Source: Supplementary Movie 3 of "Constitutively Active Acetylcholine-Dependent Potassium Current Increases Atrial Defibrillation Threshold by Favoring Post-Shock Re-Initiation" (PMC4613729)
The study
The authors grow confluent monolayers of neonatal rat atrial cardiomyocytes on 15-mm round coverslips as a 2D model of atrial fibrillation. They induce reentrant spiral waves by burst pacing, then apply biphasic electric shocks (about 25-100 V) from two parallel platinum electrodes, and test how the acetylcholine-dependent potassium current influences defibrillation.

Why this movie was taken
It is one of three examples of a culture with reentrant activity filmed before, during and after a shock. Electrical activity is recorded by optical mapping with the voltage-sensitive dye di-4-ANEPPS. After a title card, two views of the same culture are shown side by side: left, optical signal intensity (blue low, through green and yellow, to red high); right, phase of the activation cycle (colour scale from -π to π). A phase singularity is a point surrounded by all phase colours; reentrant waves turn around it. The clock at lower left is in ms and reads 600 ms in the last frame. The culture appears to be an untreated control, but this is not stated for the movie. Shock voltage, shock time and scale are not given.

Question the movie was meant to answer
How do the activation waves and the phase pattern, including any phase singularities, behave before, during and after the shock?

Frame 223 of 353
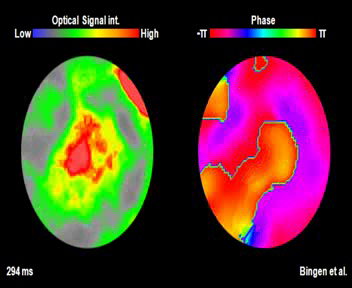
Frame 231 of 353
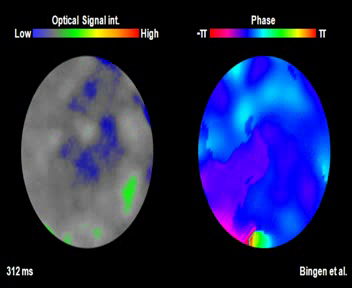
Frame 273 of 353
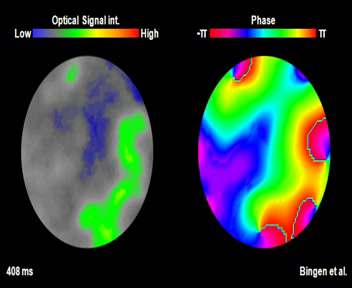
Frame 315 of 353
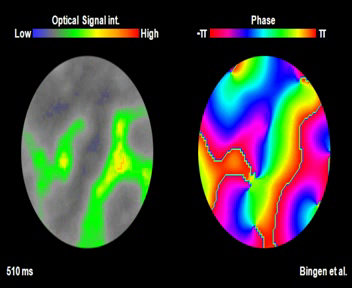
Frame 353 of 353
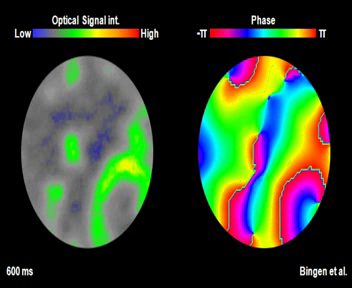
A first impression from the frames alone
The old central core site is the last strong mid-sheet spot after the shock and later lies beside new wavebreaks. At 306 ms, when most of the sheet has returned to low signal, one small intense depolarised spot remains at about the position of the old central core, and a relatively raised patch persists there at 312 ms. The late breaks at 534-552 ms have a singularity close to the same place, and at 576-600 ms the singularities flank it. The notes treat the old core as gone and the late breaks as rate-dependent. The shared position suggests that the tissue there may differ, for instance in coupling, repolarisation or non-myocyte content, so that it first anchored a rotor and later favoured block. Alternatives are that cells at the core were excited late, or that the spot is a local optical artefact.

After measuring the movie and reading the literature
Old rotor site stays weak, then borders break
In one sheet of rat atrial heart cells, a small patch beside the original spiral centre gave weak beats in 4 of 4 cycles before a shock and 3 of 5 after it, answered the shock strongly, and lay next to 1 of 2 later wave breaks, which hints at, but does not prove, different tissue there.

What would settle the cause could not be done: no staining, no repeated induction and no slow pacing of this dish. What follows is one patch in one culture.

Before the shock, a central rotor turns around (0.78, -2.21) mm with about 0.2 mm spread. The shock depolarises mid-sheet and removes it. At 306 ms one small patch is still strongly depolarised, 0.8 mm from the mean core, after its neighbours have fallen. Edge rotors then drive the sheet. At 540 ms a pair of singularities opens 0.43 and 0.66 mm from the old core and moves apart around it. The observation holds, with limits: the spot is beside the core, and only 1 of 2 interior breaks is there; the other starts 4.6 mm away.

The lingering spot is poor evidence for special tissue. Movie 1, where the shock succeeds, has a late strong patch about 0.8 mm from its last core position, in tissue that was not weak. In Movie 2 the core survives and there is no such spot.

A better clue is beat strength. The spot is at or below the 2.3rd percentile in 4 of 4 cycles before the shock and at or below about the 10th in 3 of 5 after it, including 414-462 ms, before either break. Fronts cross it in opposite directions in the two periods with the same gap, while phase advances beat by beat. Its shock response is at the 89th percentile, which argues against simple lack of dye or cells.

Several measurements narrow this. Two of five later cycles are not weak. The signal pattern is fixed over the whole sheet, even without this patch (local r=0.55), so a fixed optical pattern is a real rival. Of the three weakest patches only one answered the shock strongly. The paper's APD map shows no island at the spot, and its text reports no average effect of the core on shock depolarisation.

Seen: shared position, weak beats before and after, strong shock response, one break. Untested: different tissue, anchoring, and causing the break. I put a local tissue difference at 45%.

The paper plots the amplitude peak here (Fig. 7a; Fig. 5a) but, in what was read, does not link the old core to later breaks. Rotors anchored at heterogeneities in such monolayers are known (PMC4917258). What is left as new is one return to the site after a shock.

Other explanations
A. Functional and coincidental (about 35%). The rotor made the site weak before the shock; afterwards fast waves from opposite sides collide or slow there. For: the other break is 4.6 mm away; the 540 ms break lies on a long slanted block line; fronts merge near the spot. Against: weakness at the same place after the core is gone and before the breaks. Landing within 0.43 mm of the core has an area chance of 0.7% in the central 5 mm, but that was chosen after the fact. Both breaks lie within 0.9 mm of one of the four strongest pre-shock local minima (15% of the central area), but with n=2, chosen afterwards, this is weak, and the second patch was only at the 18th percentile.

B. Local dye, cell-density or focus defect (about 15%). For: the signal pattern is fixed across much of the sheet, even without this patch. Against: at this spot the shock response is at the 89th percentile and one later beat at the 97th; pre-shock amplitude barely predicts shock amplitude (raw r=0.17, local r=-0.03).

C. Shock or display artefact (about 5%). For: red clipping, 6-ms steps, filtering, a saturated upper-right edge. Against: three time steps of high signal and then decay; the paper's own amplitude map peaks in this area.

D. Afterdepolarisation at the spot: not favoured, no second upstroke.

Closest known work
Nearest: PMC4917258 (opened by search terms). Same type of neonatal rat atrial monolayer; a spiral anchored to a clump of heterogeneity in a dish and in a model with myofibroblasts. Same: kind of explanation. Left as new here: after a shock removed the rotor, the site stayed weak in 3 of 5 cycles and a new break opened beside it, once.
PMC4613729 (source, opened): plots the strong shock amplitude near this core; does not compare the site before and after the shock; reports no average core effect.
PMC6195347 (opened by search terms): light-made heterogeneities attract and hold spiral cores in rat atrial monolayers; imposed heterogeneity, no return after a shock.
PMC6319787, PMC6139329, PMC9524168 (abstract openings only, not opened): rotors at fibrosis or heterogeneity; no return to an old site after a shock seen there.

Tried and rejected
- A general rule that weak patches answer shocks strongly: rejected, 1 of 3 of the weakest.
- A patch uniquely fixed in an otherwise changing sheet: rejected, the pattern persists sheet-wide (local r=0.55 without the patch).
- Weakness in every later cycle: rejected, 3 of 5.
- Failure to activate at the spot in 414-534 ms: rejected, phase advances 2.6 cycles.
- Locally prolonged shock response: 18 ms above half scale in the movie, but not seen as an island in Fig. 6a; not claimed.
- Dye or cell loss as sole cause: disfavoured.
- The lingering spot as proof of special tissue: weakened by Movie 1.
- Longer rest as full reason for the strong spot: unsettled, beat timing near a core is unreliable.
- Singularities during shock frames and around 348-354 ms are phase seams, not counted.
- Repeated video frames collapsed to 100 time steps.

